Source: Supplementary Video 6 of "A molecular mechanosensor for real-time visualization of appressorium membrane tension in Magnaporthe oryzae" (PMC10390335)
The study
The rice blast fungus enters leaves using a pressurized infection cell, the appressorium, which forms at the end of a germ tube growing from a spore (conidium). The authors use a membrane-tension probe and fluorescence lifetime imaging to study pressure (turgor) in wild-type and mutant appressoria. This movie does not use that probe.

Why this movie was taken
It follows a septin in a ∆sln1 mutant, which lacks the sensor kinase Sln1, proposed to sense turgor; a separate movie shows the wild-type strain Guy11. The mutant expresses Sep5–GFP (green), marking Sep5, one of four core septins. Conidia were on a hydrophobic glass coverslip without a plant. Single panel: green fluorescence over a greyscale image (apparently transmitted light). Leica SP8 confocal, maximum projection of a z-stack, one frame every 5 min, played at 15 frames per second. The caption says 0–24 h post-inoculation; the printed clock runs 0 to about 22 h, and its zero may not be inoculation. Scale bar 10 µm.

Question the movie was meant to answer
Where is Sep5–GFP during infection-related development in the ∆sln1 mutant, and how do its distribution and the cell's appearance change over time, if at all?

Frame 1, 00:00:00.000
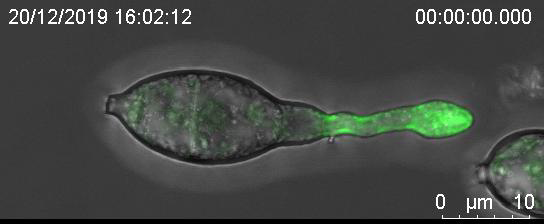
This rice blast conidium has germinated and is starting to turn its germ tube tip into an appressorium. The spore keeps its basal attachment scar at one end. At the other, the apical cell has sent out a short germ tube of roughly 15–20 µm, whose tip has swollen but is not yet rounded or walled off. Clock zero therefore falls after germination, probably a few hours after inoculation.

In wild-type strains, a hard hydrophobic surface triggers this swelling. The conidium then recycles its contents by autophagy and dies, while the appressorium melanizes, accumulates glycerol and builds enormous turgor. Septins, GTP-binding proteins that form filaments, assemble into a ring at the appressorium base, where they scaffold F-actin and help focus force at the penetration pore. Sln1 is thought to sense when turgor is sufficient and allow this repolarization, so the test is whether Sep5 organizes without it.

At present Sep5–GFP is concentrated in the swelling tip, brightest toward its apex, and lines parts of the germ tube cortex near the spore. The conidium has only weak, patchy signal, some of it probably autofluorescence, with a faint line across what looks like a septum. No ring is visible, so loss of Sln1 has not prevented germination or the early tip enrichment of Sep5.

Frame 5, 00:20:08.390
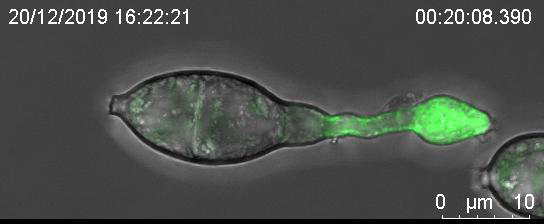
The mutant is turning the end of its germ tube into an incipient appressorium, while still growing forward. Over 20 minutes the swelling widens by about a third, from roughly 4 to 5.5 µm, and its tip advances nearly 2 µm beyond the slight drift of the whole spore. Because it bulges behind a tapered apex, wall expansion is probably spreading to the flanks before polarized tip growth has stopped.

Sep5–GFP accumulates as the swelling grows. The signal, at first strongest near the apex, now nearly fills the swelling, while much of the germ tube behind it has dimmed. Cytoplasm carrying Sep5 is probably moving forward, although new synthesis could contribute. The signal looks diffuse and close to saturated in this projection, so it shows enrichment but not filament organization, and no ring is distinguishable. The conidium still looks full and granular, with its septum visible, so it has not begun to collapse.

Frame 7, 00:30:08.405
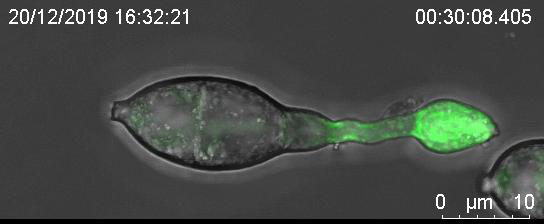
The mutant keeps inflating its incipient appressorium, with little sign of a new stage. The swelling widens by about a tenth, to just over 6 µm, and its tip moves forward a little under 1 µm relative to the spore. The neck stays in place, so the new wall is probably being added to the flanks and front of the swelling. The apex is still pointed, which suggests that tip growth is slowing at most and has not yet given way to the rounding expected of a maturing appressorium.

Sep5–GFP still fills the swelling, now ending more abruptly at the neck. That edge could reflect the shape change, or cytoplasm held in the swelling; no septum is resolved there. Small dim inclusions near the front probably mark organelles, such as lipid droplets or vacuoles, that exclude Sep5. The germ tube next to the spore keeps its Sep5 signal, so the protein has not been cleared from it. No ring is visible, and the conidium remains full.

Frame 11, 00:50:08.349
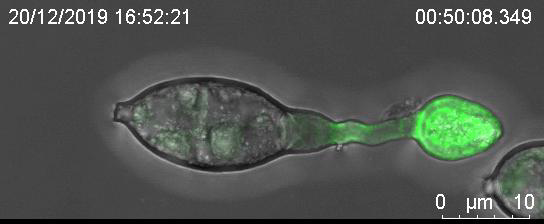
The mutant is switching from elongation to swelling. Its incipient appressorium widens steadily by about a fifth, from roughly 6.3 to 7.6 µm, while the tip gains only a few tenths of a micrometre beyond the spore's drift. The apex blunts, so wall growth is probably now spread around the cell, though the outline is still egg-shaped rather than round.

Sep5–GFP stays concentrated in the appressorium but is no longer even. A dimmer margin now surrounds a bright interior, and a bright band marks the neck. The band may be cortical Sep5 where a septum could later form, but no cross-wall is resolved. The inner contour could be early septin organization, or simply thicker cytoplasm and an excluded organelle layer seen in projection; it is not a defined ring.

Inside the conidium, rounded bodies appear on both sides of the septum and persist, some with faint signal. They are probably enlarging vacuoles, perhaps the start of content recycling, but the spore has not collapsed.

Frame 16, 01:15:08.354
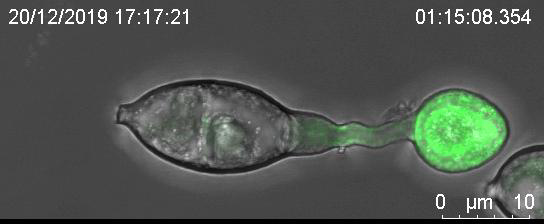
The mutant's incipient appressorium has shifted to nearly isotropic expansion. It widens from about 7.6 to 9.6 µm, fastest after the first 10 minutes, while its tip gains only about half a micrometre. The flanks bulge outward and the once-tapered apex becomes a blunt curve, so secretion and wall building are probably now spread around the cell. Loss of Sln1 does not block this rounding.

Sep5–GFP begins to sort into zones. The bright apical patch fades into the rest, and a broad bright annulus now surrounds a dimmer, mottled centre, with a weaker margin outside. This pattern persists and becomes rounder, so it may be an early step toward a septin ring, but it is diffuse; a central organelle or saturated signal in the projection could look similar. The neck band is now less distinct, weakening the idea of septum-associated Sep5.

In the conidium, the rounded body beside the septum enlarges, probably a vacuole growing as contents are recycled. The spore has not collapsed.

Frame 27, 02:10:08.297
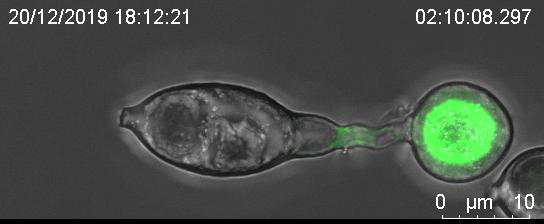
The mutant's appressorium finishes rounding up and nearly stops growing. It widens from about 9.6 to 11.5 µm, mostly in the first 25 minutes, and the blunt apex is lost as the cell becomes almost circular, so loss of Sln1 does not prevent this shape from forming.

Sep5–GFP withdraws from the cell margin into a sharply bounded central zone, with a dimmer core that shrinks but remains. This could be a broad septin assembly at the base, the precursor of a ring, or Sep5-rich cytoplasm around peripheral vacuoles; the saturated projection cannot separate them. No narrow ring is evident.

A bright Sep5 patch appears at the neck and is gone within about 25 minutes. This revives the septation idea I had discounted: a septum is known to close the germ tube neck at about the time the appressorium reaches full size [PMC10881174], though no cross-wall is resolved here.

The conidium's small apical cell, the tapered one that bears the germ tube, abruptly loses most of its Sep5 between about 01:20 and 01:30 while the germ tube beyond keeps it, probably because a vacuole fills the cell. In the two larger cells, vacuole-like bodies enlarge and the contents coarsen, consistent with recycling, but the spore wall has not collapsed.

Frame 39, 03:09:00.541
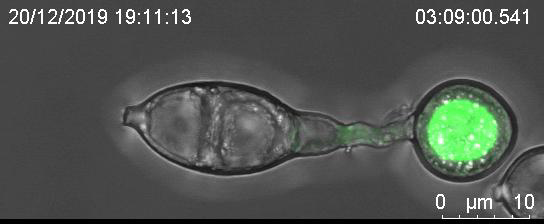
The mutant's appressorium has essentially stopped growing, at just under 12 µm, and is probably moving into maturation. Its outline darkens and thickens gradually, consistent with wall thickening and perhaps early melanin deposition, though transmitted light cannot identify melanin. Bright refractile granules become prominent about half an hour in and persist, probably lipid droplets that could later supply glycerol.

Sep5–GFP fills its dim core while its sharp edge stays about 8 µm across, so the annulus becomes a disc; I was wrong to lean toward an early ring. In wild-type cells, septins can form a basal disc that turgor-dependent actin remodelling turns into a ring, so this disc is not yet a Sln1 defect. Granules now lie in the Sep5-poor margin, which makes simple exclusion by peripheral vacuoles less likely.

The remaining germ-tube Sep5 fades. In the conidium, large smooth vacuoles now squeeze the cytoplasm against the wall and septum, consistent with advancing recycling, but the spore has not collapsed.

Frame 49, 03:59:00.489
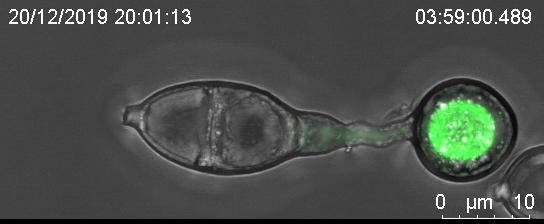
The mutant's appressorium has stopped enlarging and is reorganizing internally. Its diameter stays just under 12 µm while the outline and the peripheral zone darken, consistent with continued wall maturation and possibly melanization. That alone says nothing about turgor.

Sep5–GFP remains a disc, about 8 µm across and only slightly smaller by the end, but its centre becomes mottled. Small round bodies appear there over the first half hour and multiply into a cluster that interrupts the signal. They are probably lipid droplets or small vacuoles excluding Sep5. Clearing of the centre as septins move toward a ring is possible, but no open core or narrow ring has formed. The surrounding margin loses some of its faint Sep5.

In the conidium's apical cell, the vacuole-like body becomes indistinct and weak Sep5 signal returns around it, while the germ tube beyond keeps fading. Some of that cell's earlier loss was therefore redistribution, and septin-bearing cytoplasm persists in it. Vacuoles still fill the two larger cells, and the spore wall has not collapsed.

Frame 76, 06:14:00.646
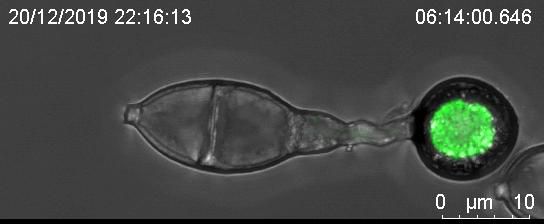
The mutant's appressorium is maturing within a fixed outline, while the spore that fed it goes on clearing its contents. The peripheral zone darkens steadily until wall and margin nearly merge, and the darkening spans the neck. This strengthens the case for melanization, so early wall maturation seems not to need Sln1, though turgor remains unmeasured.

Sep5–GFP remains a disc, shrinking only about 5%, to roughly 7.5 µm. The small bodies in its centre become less distinct, leaving a dimmer core inside a brighter, granular border. Septins may be shifting outward, but the core still holds signal and no narrow ring forms. Melanin could also be hiding weak marginal Sep5.

In the conidium's two larger cells, the granular cytoplasm along the septum thins until two clean lines remain, consistent with continued recycling. Their pale peripheral band and dark centre vanish between 05:09 and 05:14, in both cells at once and as the halo beside the spore brightens, so a focus shift explains this better than vacuole rupture. The wall keeps its shape, and nothing here shows that the cells have died.

In the small apical cell, Sep5 breaks into shifting puncta and then, like the germ-tube signal, nearly vanishes. Its contents stay granular, so the fading alone does not show that its cytoplasm is degrading.

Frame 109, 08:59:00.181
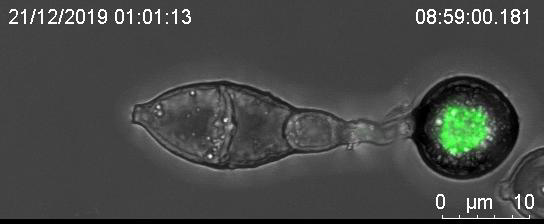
The mutant's appressorium is drawing its Sep5 inward without opening a ring. The Sep5–GFP disc shrinks by about a fifth, from just over 7 to under 6 µm, while the cell outline stays fixed, and from about 07:39 it becomes angular and lobed. Its centre stays about a quarter dimmer than its rim for most of this time, then begins to even out, weakening my suggestion that septins were shifting outward. Contraction itself is normal: septin discs contract before being remodelled into rings [PMC10881174], and wild-type discs in the companion movie also narrow as the wall darkens. One of those cells already has a clearly dim core by about 08:15 on its own clock, but the others open later, so delay and failure cannot yet be separated. Melanin thickening inward, or the refractile granules, probably lipid droplets, crowding the edge, could also narrow the visible signal.

The spore collapses. Granules gather along its septum and near the scar from about 08:24, and the small apical cell's boundary bulges into the middle cell from about 08:34. By 08:49 the wall has puckered, the spore has shortened by nearly 1 µm, the septum's bow has flipped toward the middle cell and the halo around the spore has weakened. This fits loss of turgor and contents as the two larger cells die, while the apical cell keeps some pressure.

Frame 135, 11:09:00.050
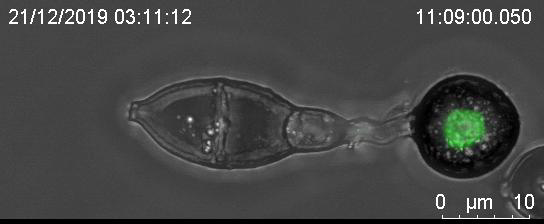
The mutant's appressorium keeps concentrating Sep5 into a smaller central patch. The Sep5–GFP disc narrows by about another fifth, from just under 6 to roughly 4.6 µm, while the cell stays near 12 µm. Its angular, lobed rim becomes more even and the signal dims, especially after about 10:24. The centre is only about a fifth dimmer than the rim, and no narrow ring forms, whereas all three wild-type cells in the companion movie have a distinctly dim or hollow core by this clock time, counted from a similar early stage. Remodelling is therefore at least delayed in this mutant cell. Refractile granules disperse from the Sep5 edge into the vacated margin, so crowding by granules looks less likely to be driving the retreat. Contraction or loss of septin could explain it; melanin closing in or bleaching could also contribute, because shrinkage without brightening does not demonstrate compaction.

The spore regains about half of its lost length, its wall smooths and its septum straightens, so part of the puckering was temporary. Pale bands again line both larger compartments around darker centres, but similar bands came and went with focus before, so they are weak evidence about the wall. Granules gather beside the septum, and the small apical cell still bulges, with granular contents.

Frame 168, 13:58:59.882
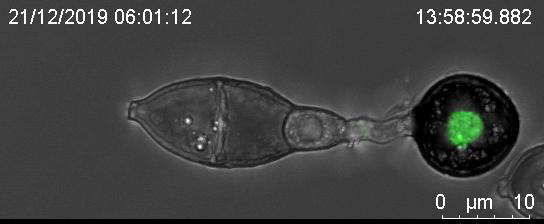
The mutant's appressorium keeps its Sep5 in a compact central patch instead of opening a ring, now well after its wall finished rounding. The Sep5–GFP disc narrows from about 4.6 to roughly 4 µm, mostly before 13:04, then holds its size and grows rounder. Its slightly dimmer centre fills in completely, so that was not a ring opening. In the companion wild-type movie the three cells go the other way: their outer edge holds while the core keeps emptying. Sln1-dependent turgor sensing is reported to be required for septin-ring formation [PMC11213810], and this cell fits that.

Refractile granules, probably lipid droplets, disperse further outward, leaving most of the disc's surroundings clear, while the interior darkens more. Melanin may therefore still be masking the edge of the signal, but masking at the edge cannot account for a filled centre.

In the two larger spore compartments the pale bands vanish together between about 11:29 and 11:34, with a change in the halo around the spore, so they were a focus effect and say nothing about the walls. The small apical cell shows a rounded body, probably a vacuole, that goes in and out of view, consistent with it keeping organized contents.

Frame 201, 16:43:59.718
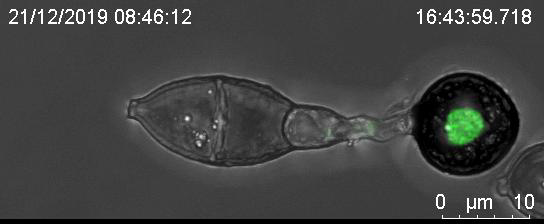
The mutant's appressorium has reached a stable late state: its central Sep5 neither retreats further nor opens into a ring. For nearly three hours the Sep5–GFP patch stays close to 4 µm across, widening by a few per cent and regaining some brightness, with fine mottling but no lasting hollow core. Its sharp, steady edge now makes me take masking more seriously. In wild type, melanin lines the wall except at the basal pore, so we may be seeing a wider pool of Sep5 through that clear window; a true central septin aggregate would look similar. Either way the window's centre is filled, where the wild-type cells in the companion movie are clearly hollow.

Refractile granules, probably lipid droplets, keep changing position in the margin and touch the patch at different points, which suggests a living, mobile cytoplasm.

The apical spore cell's rounded body keeps changing shape and visibility, and weak signal reappears along the germ tube, after hours near zero, and at the end at that cell's neck. Unless this is autofluorescence, the germ tube still holds septin-bearing cytoplasm. The two larger compartments remain inert.

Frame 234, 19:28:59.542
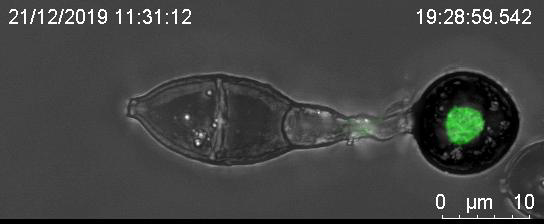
The mutant's appressorium holds its late state: Sep5 stays in a central patch about 4 µm across, which ends with a rounder, more even rim but no hollow core. A patch that keeps its size while granules move around it fits either a stable central septin aggregate or a Sep5 pool seen through the unmelanized pore region; one projection cannot separate them. The refractile granules, probably lipid droplets, gather from a fine scatter into fewer, coarser clusters in the margin, so they may be aggregating or fusing.

The apical spore cell still looks alive. A large body, probably its vacuole, keeps changing outline and presses bright cytoplasm toward the wall and neck, while weak signal shifts between that neck and the germ tube and roughly doubles in the germ tube. That mobility argues against fixed wall autofluorescence.

In the two larger compartments, dark centres with pale borders sharpen from about 18:00. They darken in both cells together as the halo beside the spore weakens, as in earlier focus shifts, so they give no reason to think these dead cells have changed.

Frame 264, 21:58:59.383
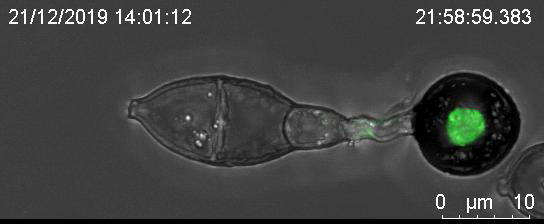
The mutant's appressorium ends the movie in the same late state, with Sep5 still in a mottled central patch a little over 4 µm across. Its centre dims by about a fifth relative to its rim over the last two hours, but no hollow core opens. Over nearly 22 hours Sep5 filled the swelling, narrowed to a disc and then a patch, and never formed a clear ring, whereas all three wild-type cells in the companion movie opened hollow rings within about 11 hours and kept them to about 17:53. This fits a role for Sln1 in turning the disc into a ring. Melanin may still mask the patch's true edge, and this is one mutant cell.

The refractile granules, probably lipid droplets, scatter again and regroup, so the coarser clusters I suggested might be fusing were probably temporary gatherings. Granules and rounded bodies also shift through the germ tube, crowding beside the appressorium at 21:33 and then thinning, while the weak signal there persists. With the apical spore cell's changing vacuole, this suggests that cytoplasm is still alive.

The dark centres in the two dead compartments switch on and off between single frames from 19:53 to 20:53, each time with a change in the halo around the spore, so they are a focus effect.

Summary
On a hard hydrophobic surface, a rice blast conidium builds an appressorium at its germ tube tip while recycling its own contents. In wild type, septins form a basal disc that contracts and is remodelled into a ring, which scaffolds actin at the penetration pore [PMC10881174]; Sln1 is proposed to sense when turgor is sufficient.

In this ∆sln1 cell, Sep5–GFP was enriched in the swelling tip at 00:00. Tip growth gave way to nearly isotropic expansion by 01:15, and the appressorium stopped enlarging at about 12 µm around 03:09. Sep5 withdrew from the margin into a disc about 8 µm across, passing through a broad annulus whose dim core filled in. The wall and margin darkened, probably through melanization. The disc narrowed to about 4 µm by 13:04 and stayed mottled and central until 21:58.

Meanwhile, vacuoles filled the conidium's two larger cells. Between about 08:24 and 08:49 the spore shortened by nearly 1 µm, its septum buckled and its halo weakened, probably marking their death. The small apical cell bulged into the middle one and kept changing contents to the end.

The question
Largely answered for this cell. Sep5–GFP goes from the growing tip (00:00), to most of the swelling with a brighter diffuse annulus (01:15), to a central disc (03:59), to a compact patch (13:58 and 21:58). The paper's wild-type movie gives the comparison: its cells also swell, form a filled disc, darken and narrow that disc, but all three then open a hollow core within about 11 hours and keep it to about 17:53. By the end their cores hold about a fifth to a third of the rim's signal. In the mutant the core never falls lastingly below about 70% of the rim and is still near 80% at the end. The visible difference is therefore the disc-to-ring step, not early enrichment, rounding, darkening or contraction. This agrees with reports that septin-ring formation needs Sln1-dependent turgor sensing [PMC11213810].

The limits are one mutant cell against three wild-type cells, no turgor measurement here, saturated early signal, and a maximum projection that leaves basal organization unresolved. Melanin masking could hide the patch's edge, but would not fill its centre.

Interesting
The apical conidial cell appears to outlive its two sisters: its vacuole-like body keeps changing shape, and weak Sep5 signal in the germ tube, almost gone by mid-movie, rises again from about 15 hours. This is probably not due to losing Sln1, because one of the two fully visible wild-type spores also keeps a bulging, Sep5-labelled apical cell, while the other does not. Conidial cells are reported to die in sequence from the distal one, leaving only the appressorium nucleus by 24 h [PMC12089313], so this cell may simply be last. I am fairly confident of its activity, less of survival; viability dyes and nuclear markers would test it.

Sep5 narrows as the wall darkens (03:59–13:04), then settles. Wild-type discs narrow too, so this retreat is not the mutant defect. It may be true contraction, or a wider pool seen through the unmelanized pore. I cannot choose; a free-GFP control and basal-plane imaging would help.

Refractile granules, probably lipid droplets, remain mobile in the appressorium to 21:58. Similar rounded bodies remain in the wild-type margin to about 17:53, so their persistence is no sign of a Sln1-specific block in lipid breakdown. Their identity is unknown; lipid dyes, timed in both strains, would show whether breakdown differs.

